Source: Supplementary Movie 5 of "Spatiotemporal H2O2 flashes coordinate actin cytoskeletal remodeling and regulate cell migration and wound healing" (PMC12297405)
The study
The authors put a fluorescently tagged DUOX2, an NADPH oxidase that makes H2O2, into human lung epithelial NCI-H661 cells, which otherwise lack DUOX enzymes. They ask where the enzyme is in living cells and whether it has a role in cell shape, protrusions and migration.

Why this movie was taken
It belongs to the part on lamellipodia, and follows the tagged enzyme at the edge of a living cell. H661 cells expressing DUOXA2 (the partner DUOX2 needs) were transiently transfected with UnaG-DUOX2 and imaged 48 h later. The only signal, shown in white, is UnaG, a small fluorescent protein that fluoresces when it binds bilirubin; it marks DUOX2, and actin is not labelled. No added stimulus is stated. Single-panel confocal, 60X oil objective, about 20 s per image; the last frame's clock reads 26 min 42 s. The movie is described as changing to higher digital zoom. Scale bar 10 µm.

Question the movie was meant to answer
Where is DUOX2 in the cell while the cell edge changes shape, and does its location change over time?

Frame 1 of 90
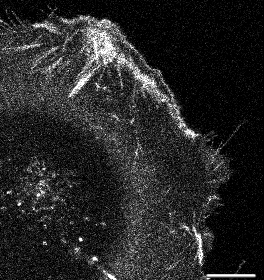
This lung epithelial cell carries DUOX2, a multipass membrane oxidase that takes electrons from cytosolic NADPH and makes H2O2 on the far side of the membrane: outside the cell, or in the lumen of a vesicle. From other work, DUOXA2 helps it leave the ER and reach the surface, and calcium activates it through its EF-hands. The cell edge normally advances when branched actin pushes out a lamellipodium, and retracts or ruffles when adhesion and contraction prevail. H2O2 can oxidise cysteines in actin regulators, so an oxidase held at the edge could act locally. The movie tests whether DUOX2 stays there as the edge remodels; UnaG reports its position, not its activity.

At the start DUOX2 is already unevenly spread. It is enriched in a broad band just behind a thinner marginal line, and in a patch at the cell's corner, from which straight bundle-like streaks run inward. Fine projections, filopodia or retraction fibres, also carry it, while puncta deeper in the cell are probably secretory or endocytic vesicles. The band and streaks suggest an association with actin-rich structures, but folded or ruffled membrane would also look brighter, and one frame cannot show whether this edge is advancing.

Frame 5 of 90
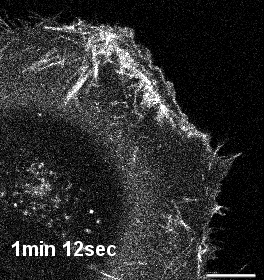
Different stretches of the cell edge now behave differently, and DUOX2 stays in both. Between the corner and the flank the margin creeps out unevenly, by about 1–2 µm in 72 s, becoming scalloped, probably as branched actin pushes locally. The top of the corner draws back slightly. Along the flank, two small rounded lobes collapse into a pointed spike and a row of short projections, so those are probably retraction fibres still anchored to the substrate.

DUOX2's band persists behind the advancing margin but widens and frays inward, while the compact corner patch loosens into a mesh. That fits membrane folds or actin-linked structures rearranging, perhaps with rearward flow; nothing here separates these. The thickest streak persists with a small inward shift while thinner ones change from frame to frame, as bundles of differing stability would. The deep puncta shift between frames, consistent with moving vesicles, but 18 s sampling is too coarse to follow them individually.

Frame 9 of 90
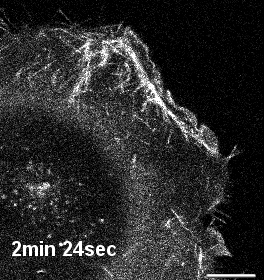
The cell is now pushing out short lobes in front of a DUOX2 band that has tightened. By 2 min 24 s the wide, frayed band has narrowed into a nearly continuous cord that stays about where it was, while two lobes swell 1–2 µm beyond its lower end, mostly within the last 36 s. DUOX2 lines them but is sparser than in the cord. The cord could be membrane gathered over a compacting actin arc at the base of new lamellipodia, or a fold; the lobes' roundness leaves blebs possible.

The flank reverses its retraction: membrane fills in between the projections, and a triangular sheet spreads out by about 3 µm, probably as actin assembly again outpaces pulling.

The thickest inward streak, earlier the stable one, now splits into fainter strands, so it too turns over within a minute or two. Deep puncta give way to a more compact cluster, perhaps vesicles gathering, though a small focus shift could do the same.

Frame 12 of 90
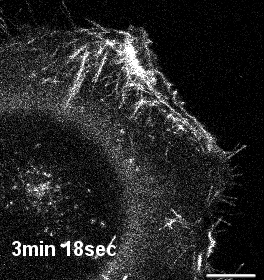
The cell is concentrating DUOX2 at its corner while the rest of the cord comes apart. Over 54 s the upper cord thickens step by step into a dense wedge that hardly moves, and the lower cord unravels into thin lines and ragged patches. The enzyme may be carried there as membrane and its underlying cortex compact, but a ruffle folding upward would also stack more membrane into the confocal slice.

The two lobes merge into one DUOX2-lined strip within about 18 s, and its margin then straightens. That favours a small lamellipodium or ruffle over separate blebs, without excluding them. A side branch of the cord shifts inward by 1–2 µm, as slow rearward flow would produce.

The strands of the inward streak straighten into sharp, parallel lines, suggesting bundles rebuilt under tension. On the flank, the triangular sheet gains nothing lasting: it collapses by about 3 µm into a dense ridge, so DUOX2 stays with membrane that is probably folding as it retracts.

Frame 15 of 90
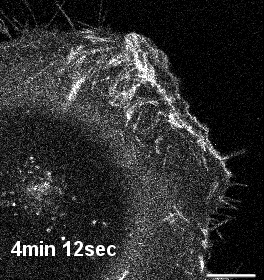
The cell is now advancing at its corner, and the DUOX2 concentrated there spreads out again. In 54 s a thin sheet in front of the wedge fills in and its margin moves out by about 2–3 µm, probably through branched-actin assembly. DUOX2 lines this new edge more sparsely than the cord behind it. The wedge loosens into strands and shifts outward by 1–2 µm, while the lower cord gathers into a clearer line. The enzyme-rich zone therefore follows the edge, and the earlier wedge was a temporary state.

Behind the cord, short branches turn into arcs and loops, some moving inward by about 2 µm. Rearward flow carrying folded membrane would explain this; early macropinocytic cups are possible, but no closure is seen. The thickest streak loses its edge-side half and its shorter neighbour disappears, suggesting bundles disassembling or leaving the focal plane.

The flank ridge still withdraws by about 1–2 µm and thins, so advance and retraction remain local.

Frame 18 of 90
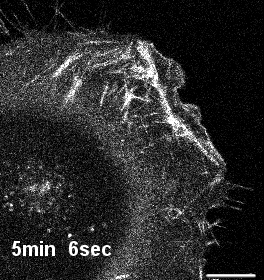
The cell gathers DUOX2 into one straight cord at its corner, then pushes two rounded lobes out in front of it. Over the first 36 s the marginal line sharpens and smooths beside the cord. In the last 18 s the lobes swell by 2–3 µm while the notch between them stays put or draws back slightly. Such fast, rounded local growth fits pressure-driven blebs or a scalloping ruffle equally well. DUOX2 rims both lobes and faintly fills them, but the cord stays the richest site and does not follow them out, so it probably marks a more stable fold or actin-backed base.

The tip of the corner slips back by 1–2 µm, and the upper flank retracts, leaving projections.

Behind the cord, most arcs collapse into a branched node, which weakens the macropinocytic reading there. Near the flank, however, a V-shaped branch becomes a ring about 2–3 µm wide, present in two successive frames: possibly a cup seen from above. Farther back, a diffuse patch sharpens into a straight streak, suggesting new bundling.

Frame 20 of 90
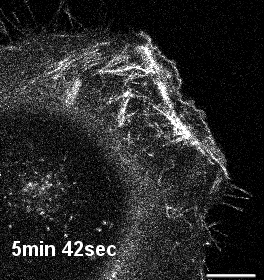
The cell merges its two lobes into one low strip instead of extending them. The notch between them fills within about 18 s; the upper lobe then settles back slightly while the margin below it gains about 1 µm. As before, this resembles a scalloped lamellipodium or ruffle more than independent blebs, though without labelled actin blebs are not excluded. The corner tip, which had slipped back, pushes out again by 1–2 µm.

DUOX2 keeps the cord as its richest site, but in the last 18 s the cord separates into overlapping strands, with a dense patch in its lower half. So it is probably several folds or bundles lying together, and the enzyme redistributes as they shift. Just behind it, a sharp streak joins the cord as others fade or fray, consistent with bundles realigning under tension.

The ring near the flank flattens, then becomes an irregular patch with no visible closed vesicle, weakening the macropinocytic-cup reading; a transient fold is likelier.

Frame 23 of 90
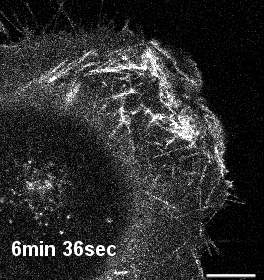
The cell resumes its advance at the corner: two lobes swell ahead of the cord, by about 3–5 µm in 54 s. The upper lobe barely moves at first, then gains about 2 µm in each of the last two steps; the lower passes through an angular stage before rounding. By the end the notch between them has moved out too. That favours a broad lamellipodium or ruffle over two independent blebs, though pressure may help.

DUOX2 is sparse in the newest membrane of the upper lobe but marks a line behind it, close to where the margin lay earlier. This could be the former edge left as a cortical arc, or a fold. The cord spreads into ragged strands, while its dense lower patch persists and loses its continuous link toward the flank. So the enzyme's richest zone stays behind the newest edge.

The corner tip retracts slightly, while the upper flank partly fills in between its projections. Deeper in, the node opens into a branched network and two strands resolve into one straight streak, probably as bundles rearrange. The former ring gives way to a straight line, further weakening the cup reading.

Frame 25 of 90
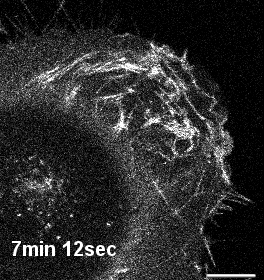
The cell turns its two advancing lobes into one broad front. Over 36 s the notch between them fills and moves out by about 3–4 µm, mostly in the first 18 s through an angular corner lined with DUOX2, and a very faint sheet extends past the upper lobe. This coordinated advance strengthens the reading of a lamellipodium or ruffle, although a small bulge on the lower lobe could still be a bleb.

DUOX2 remains sparse in the newest membrane and richer in lines behind it. The outermost line bows outward by about 2 µm, then nearly stops, so my "former edge left behind" idea was too static: a moving fold or actin-backed ridge fits better. The upper cord unravels into loops and a sharp inner line, while the lower patch persists. Branches beneath that patch close into a ring 3–4 µm wide; a cup is possible, but an earlier ring collapsed into a patch.

Beside the flank, the margin withdraws by about 1–2 µm, exposing a comb of probable retraction fibres.

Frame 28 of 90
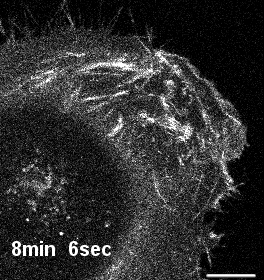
The cell advances its front by first folding it back, then spreading it again. In the first 18 s the faint sheet ahead of the upper lobe disappears, leaving a DUOX2-rich margin, while the lower bulge narrows into a straight, dense fin. The fin then gives way to a rounded lobe reaching about 3 µm farther out, and by 8 min 6 s the notch above it has filled, making one smooth front. A sheet that tips up, appears dense edge-on and flattens again would explain this order, so a ruffling lamellipodium is now likelier than a bleb.

DUOX2 again fills the new lobe thinly. The inner line behind it breaks up late, but the dense patch persists, so enrichment does not simply follow the edge. The neighbouring ring opens and fragments with no visible closed vesicle, arguing against a completed cup.

Deeper in, one streak lengthens and sharpens, probably through bundling. At the flank, the comb of fibres shortens only in the last step, as if attachments were releasing.

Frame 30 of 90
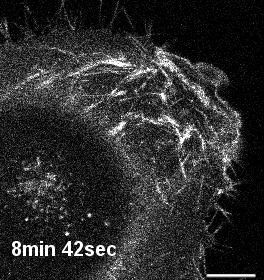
The cell shifts its protrusion along the front: a new lobe grows near the corner tip while the formerly leading lower lobe draws back by about 1 µm. The new lobe first appears as an angular, DUOX2-lined projection, then rounds out to about 3 µm beyond the earlier margin within 36 s, while the notch below it stays back. This angular-to-rounded order, seen before, favours a ruffling sheet unfolding over a bleb, though the overhanging shape keeps a bleb possible.

DUOX2 fills the new lobe thinly but builds up in the inner line behind it, which changes from broken pieces to a straight, thick cord, its lower half about 2 µm nearer the edge. So that line's breakup was brief; folding or actin bundling could rebuild it.

The dense patch joins neighbouring fragments into a scalloped arc ending in a Y-shaped junction, perhaps under tension. Along the flank, membrane thins away between newly exposed fibres, so some attachments still hold.

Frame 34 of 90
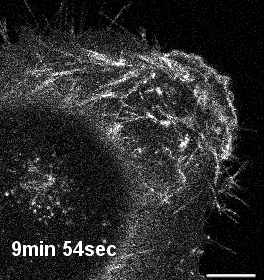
The cell spreads its new lobe into one broad, convex front. In the first 18 s the lobe's tip draws back by about 2 µm while the notch below it only partly fills; the next step brings most of the outward gain, about 2 µm at the notch, and the front then nearly stops. An overhanging lobe absorbed into a continuous edge again fits an unfolding ruffle better than a bleb.

As the front slows, DUOX2's cord broadens, then breaks into diffuse patches, leaving the scalloped margin as a relatively sharper DUOX2 line. The fold or actin bundle behind it may be loosening into the sheet; transfer of enzyme to the edge is not shown.

The scalloped arc first straightens into forked strands, then fragments, leaving the dense patch isolated but in place, so that patch does not depend on its links. Just below the front, the flank withdraws by about 2 µm, baring longer fibres, probably retraction fibres.

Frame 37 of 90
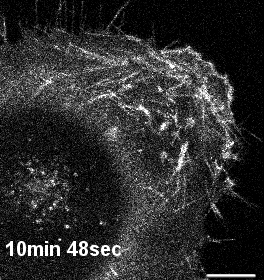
The cell stops advancing here and reorganises the sheet it has built. The upper front keeps roughly its position but turns from scalloped to angular, while the lower front slips back by about 1 µm and ends in a ragged DUOX2 clump, probably because retraction now matches or exceeds actin assembly.

Behind the margin, DUOX2's diffuse patches gather into an oblique line, separated from the upper front by a DUOX2-poor gap. So the band's loosening was again temporary; a fold or actin bundle could be rebuilding there.

The dense patch lengthens stepwise from about 2–3 µm into a straight rod of about 6 µm, along the path of a strand that had met it. Calling the patch independent of its links was therefore too strong. Bundling under tension or a fold seen edge-on would both explain it. The strands nearby break into short pieces.

At the flank, the branched fibres persist for 36 s, then mostly shorten or collapse into a knot, as if attachments released.

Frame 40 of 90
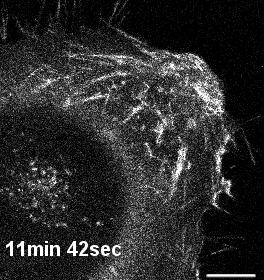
The cell now retracts its front and compacts DUOX2 behind it. First the upper corner pushes out by about 1–2 µm, in 18 s; then it draws back and rounds off, and by 11 min 42 s the angular front is a smooth convex edge about 2 µm behind its earlier limit. Contraction or rearward flow has probably overtaken actin assembly.

DUOX2's oblique line straightens and thickens, and the DUOX2-poor gap ahead of it fills in, leaving a dense wedge. A sheet folding back over its base would explain this, as would a compacting cortex; new delivery of enzyme is not shown.

Below, a notch opens where the margin withdraws, while the ragged clump and knot join into one DUOX2-rich ridge still tethered by fibres, probably membrane collapsing between attachments.

The rod extends inward to about 9–10 µm with a tapered tail, which favours a bundle, though a fold remains possible. The upper flank thins late, leaving longer fibres exposed.

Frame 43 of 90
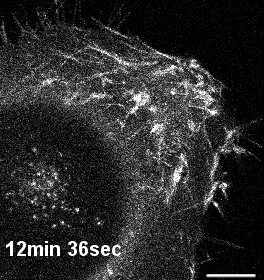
The cell keeps retracting its front, and the DUOX2-rich wedge there breaks apart. The rounded corner flattens into an oblique edge 1–2 µm farther back. The wedge is still solid after 18 s, then fragments over the next 36 s, as expected if a fold or compact cortex relaxes or tears into smaller pieces. Below it, a thin, concave DUOX2 line appears in the last step as the notch deepens by about 2 µm. The flank ridge straightens and slips inward while short projections stay outside, so adhesions probably still hold some membrane.

Behind the front, DUOX2 strands shorten into compact patches. One passes through a ring about 3 µm wide, then fills in; a cup is possible, but no vesicle closes, and contracting actin nodes would also fit. The rod's outer end splits into a fork and its tail fades, then returns, so it is probably several strands or folds rather than one fixed bundle. Near the upper flank, streaks realign parallel to the new margin, perhaps under tension.

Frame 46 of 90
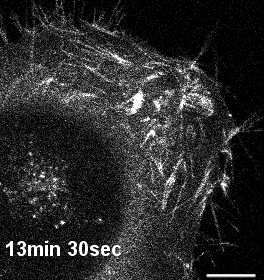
The cell is re-covering its front with a thin sheet. In the first 18 s a faint margin appears ahead of the corner; by 13 min 12 s it bridges the notch, and the edge there ends about 3–4 µm farther out. Renewed branched-actin assembly is the likely driver. DUOX2 is sparse in this sheet, and the concave line that had lined the notch fades, so that line was probably the temporary edge. Parts of the upper flank spread outward too, by about 1–2 µm.

Behind it, DUOX2's fragments gather into an arched patch, while a deeper node compacts stepwise into a dense wedge, and its neighbour elongates and shifts inward by 1–2 µm. This fits actomyosin contraction with rearward flow, or folding membrane. In the sheet below the patch, a small DUOX2 spot opens into a ring about 2 µm wide that stays in place; it may be a small cup or vesicle. The rod's fork opens, and the flank ridge slips inward as it separates into parallel strands, again suggesting several bundles or folds.

A thin projection at the corner tip is short at first and leans toward the upper flank; in the last step a fibre about 9 µm long points away from the cell there. If it is the same fibre, it has probably swung into the focal plane, since growth that fast would be unusual.

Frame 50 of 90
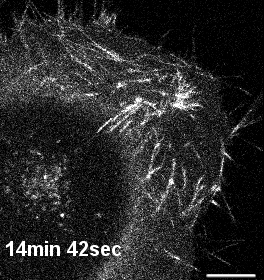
The cell holds its new thin sheet at the front while reshaping the DUOX2-rich structures behind it. The margin there shifts little and DUOX2 stays sparse in it, so enrichment still lags the newest membrane.

The deeper wedge opens within 18 s, sending a spike inward. By 14 min 6 s a thin DUOX2 bridge joins it toward the arched patch. The spike then lengthens, and in the last step splays into several parallel streaks, the longest about 10 µm, while the patch becomes a star of short spokes. So the wedge was a transient compact state. Pulling on a contractile node could align actin bundles or wrinkle the overlying membrane this way; without labelled actin, these look alike.

The small ring in the sheet shrinks to a dense spot by 14 min 6 s and is gone 18 s later. A cup that closes and leaves the focal plane would do this, and so would a fold that flattens.

On the flank, membrane fills in behind the outer strand, leaving a straighter margin. The upper-flank fibres gather into a tuft late, perhaps as attachments release. The 9 µm corner projection is lost after 18 s while a thinner fibre beside it remains, supporting movement through focus rather than growth and shrinkage.

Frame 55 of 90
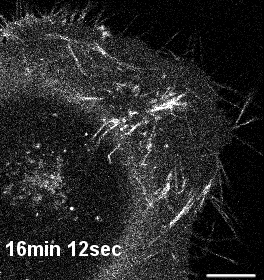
The cell draws its DUOX2-rich star inward and remodels it into a spindle. The spokes first gather into a denser core; from 15 min 36 s that core lengthens along the line of the inner streaks, ending about 3 µm farther back. The inner streaks also shift inward, then curve and break into short pieces and loops, mostly in the last step. Shared inward movement fits rearward flow, and the alignment supports pulling between the two structures, though a fold of membrane stretched along that axis would look the same.

Ahead of them the thin front stays DUOX2-poor and makes no net advance, slipping back by less than 1 µm. DUOX2's enrichment therefore moves away from a nearly stationary edge, so it is not simply left behind by new protrusion here. On the lower flank, the marginal strand swings inward into parallel, bundle-like lines as the margin withdraws by about 2 µm, baring long fibres that probably remain attached.

On the upper flank, membrane partly fills in beneath a DUOX2-lined fringe and streaks behind it thin out. The tuft collapses into a knot inward of its former position, as if its fibres had detached.

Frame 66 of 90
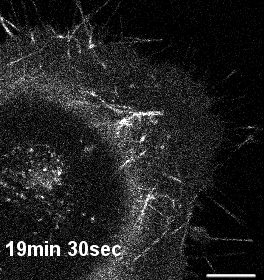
The cell fuses its DUOX2-rich spindle with the inner streaks, then loses much of that link. By 18 min they form one multi-stranded cable, about 18 µm long, while its outer end slides inward by roughly 3 µm. That fits a contractile connection, though a stretched membrane fold would look the same. The inner half, which lies over the cell body, then rounds up at 18 min 36 s into a dense drop with a tail. By 18 min 54 s a compact body lies about 2–3 µm farther in, clear of the cable; it drifts a similar distance inward over the next 36 s while fading. A piece of the cable may have pinched off and been internalised, but a fragment sinking out of focus is not excluded. A second compact spot nearby also moves about 2 µm inward.

The remaining outer half shortens into a fork, which a separate strand joins from along the border of the cell body.

The thin front withdraws steadily by about 2–3 µm, remaining smooth and DUOX2-poor. Retraction alone therefore does not load this edge with DUOX2.

On the lower flank, the bundle-like lines splay into a fan, then collapse inward into a branched node, as if losing anchorage. The upper flank withdraws about 3 µm, leaving long DUOX2-bearing fibres. A small membrane patch persists among the lower ones, probably still attached.

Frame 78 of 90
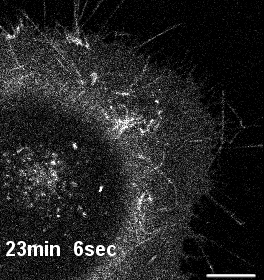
The cell dismantles its DUOX2-rich cable into a mesh, as tension release or bundle disassembly would do. The strand along the border of the cell body sharpens at 20 min 6 s and meets the outer fork; it lies elsewhere than the inner half that was lost. It then shortens toward the fork and by 21 min 54 s breaks into loops, which become a spoked node and then a looser cluster. A ring about 2 µm wide persists there for over a minute before opening. A macropinocytic cup is possible, but its uptake is not seen.

At 22 min 12 s a short DUOX2 rod, about 2–3 µm long, appears just inward of the mesh. In the next three frames it moves over the cell body by about 2, 3 and then 6 µm, and shortens into a compact spot. Such directed, speeding movement fits a tubule or vesicle carried inward along microtubules, probably endocytic, although its release from the mesh was not caught and another spot appears nearby.

The thin front withdraws by about 1 µm, leaving a fibre outside it and still carrying little DUOX2. The small membrane patch among the lower fibres vanishes while fibres remain, so it was not lastingly anchored.

On the upper flank, strands continuous with external fibres extend inward, join into a U, then collapse into a small patch, perhaps as slack membrane or bundles are pulled in.

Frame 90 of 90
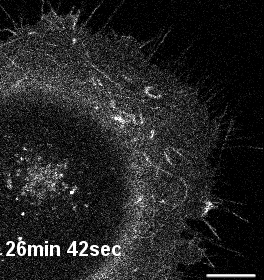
The cell briefly pulls its DUOX2-rich mesh into line again, so its dismantling was incomplete. By 24 min 54 s the mesh forms straight, partly doubled strands about 10 µm long, which then shorten into a compact spot with small loops. Bundling followed by release would explain this, as would membrane folding and relaxing. Nearby, another strand gathers into a patch and then opens into a C about 3 µm wide; a macropinocytic cup is possible, but it does not close here. Thin DUOX2 arcs and rings, about 5–8 µm wide, persist in the sheet toward the lower flank, probably shallow creases or circular ruffles.

Over the cell body, a compact DUOX2 spot, probably the one that had been moving inward, reaches the central cluster of puncta at 23 min 24 s and stays beside it to the end, as an arriving endocytic carrier would.

On the lower flank, a small sheet spreads between fibres, then within about 72 s collapses into a DUOX2-rich knot still tethered to them. Retracting membrane can therefore concentrate the enzyme when it crumples between anchors. On the upper flank, by contrast, membrane advances 2–3 µm between fibres and stays DUOX2-poor, as does a late lobe below the knot.

Across the movie, then, DUOX2 stays in the peripheral membrane, but its rich band behind the edge accompanies the main advance and is gone after it ends. Whether it drives that advance or is carried with folding membrane is not shown.

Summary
DUOX2 is a membrane oxidase that makes H2O2 on the outer or luminal face, so its position sets where H2O2 could act. Here UnaG shows DUOX2 in the peripheral membrane, projections and deep puncta, probably vesicles, of one lung epithelial cell. At the start it is rich in a cord behind the margin and in a corner patch with inward streaks. Until about 10.8 min the cell repeatedly pushes out lobes that merge into a broad front, probably ruffling lamellipodia driven by branched actin, and the front moves out by about 8 µm on average while DUOX2's cord tightens, frays and re-forms behind it. From about 11 to 12.6 min the front retracts, and DUOX2 first compacts into a wedge, then fragments. By 13 min 12 s a thin, DUOX2-poor sheet re-covers the edge; it holds for about 3 min, then withdraws slowly. Farther in, DUOX2-rich structures join into a cable of about 18 µm by 18 min, then break into a mesh and loops, and compact pieces move inward over the cell body. By 26 min 42 s the front has lost most of its gain and almost all of the original band.

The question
DUOX2 is at the cell periphery throughout, and its enrichment changes within tens of seconds, so the movie answers the location question partly. It is concentrated in a band or cord behind the margin at 0 and 5 min 6 s (frames 1, 18) and behind a new lobe at 8 min 42 s (frame 30). By 13 min 30 s (frame 46) the new sheet is DUOX2-poor, and by 26 min 42 s (frame 90) enrichment remains mainly in inner loops and a flank knot. Over minutes, the band accompanies the main advance and is lost in roughly 5 min after it stops; from moment to moment it lies behind the newest membrane, and later sheets spread without it. Enrichment therefore does not simply follow protrusion. Without labelled actin or a membrane control, true recruitment cannot be separated from folded membrane, and neither H2O2 production nor causation is shown.

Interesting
First, DUOX2 within about 1–6 µm of the front edge falls by about 60% between 12 and 17 min, while the diffuse signal of the sheet stays within about 10% and the deep puncta persist. Bleaching or a general focus change should not be this selective; ruffle flattening, inward flow or endocytosis could explain it. I am confident of the loss, unsure of the cause. Z-stacks with a membrane dye, and surface labelling of DUOX2, would test it.

Second, DUOX2-rich strands straighten, fuse, compact into nodes and reopen within minutes. This could be membrane over contractile actin bundles, or wrinkles; confidence in actin involvement is moderate. In another UnaG-DUOX2 cell of the same study, flat sheets are also dim and crumpled regions rich in signal, which keeps folding a strong alternative. LifeAct and myosin imaging, with blebbistatin or Arp2/3 inhibition, would help, as would a neutral membrane marker.

Third, some DUOX2 may be internalised. The cable's inner end rounds up and a compact body moves inward near 18 min 54 s, and from 22 min 12 s a short rod travels from beside the mesh to the central puncta, where a spot remains. Rings and C-shapes about 2–4 µm wide might be macropinocytic cups, but no closure is resolved. Confidence in inward transport is moderate, in macropinocytosis low, because 18 s sampling makes identities uncertain. Fluorescent dextran uptake with fast three-dimensional imaging would decide, and a local H2O2 sensor could show whether the enzyme is active there.

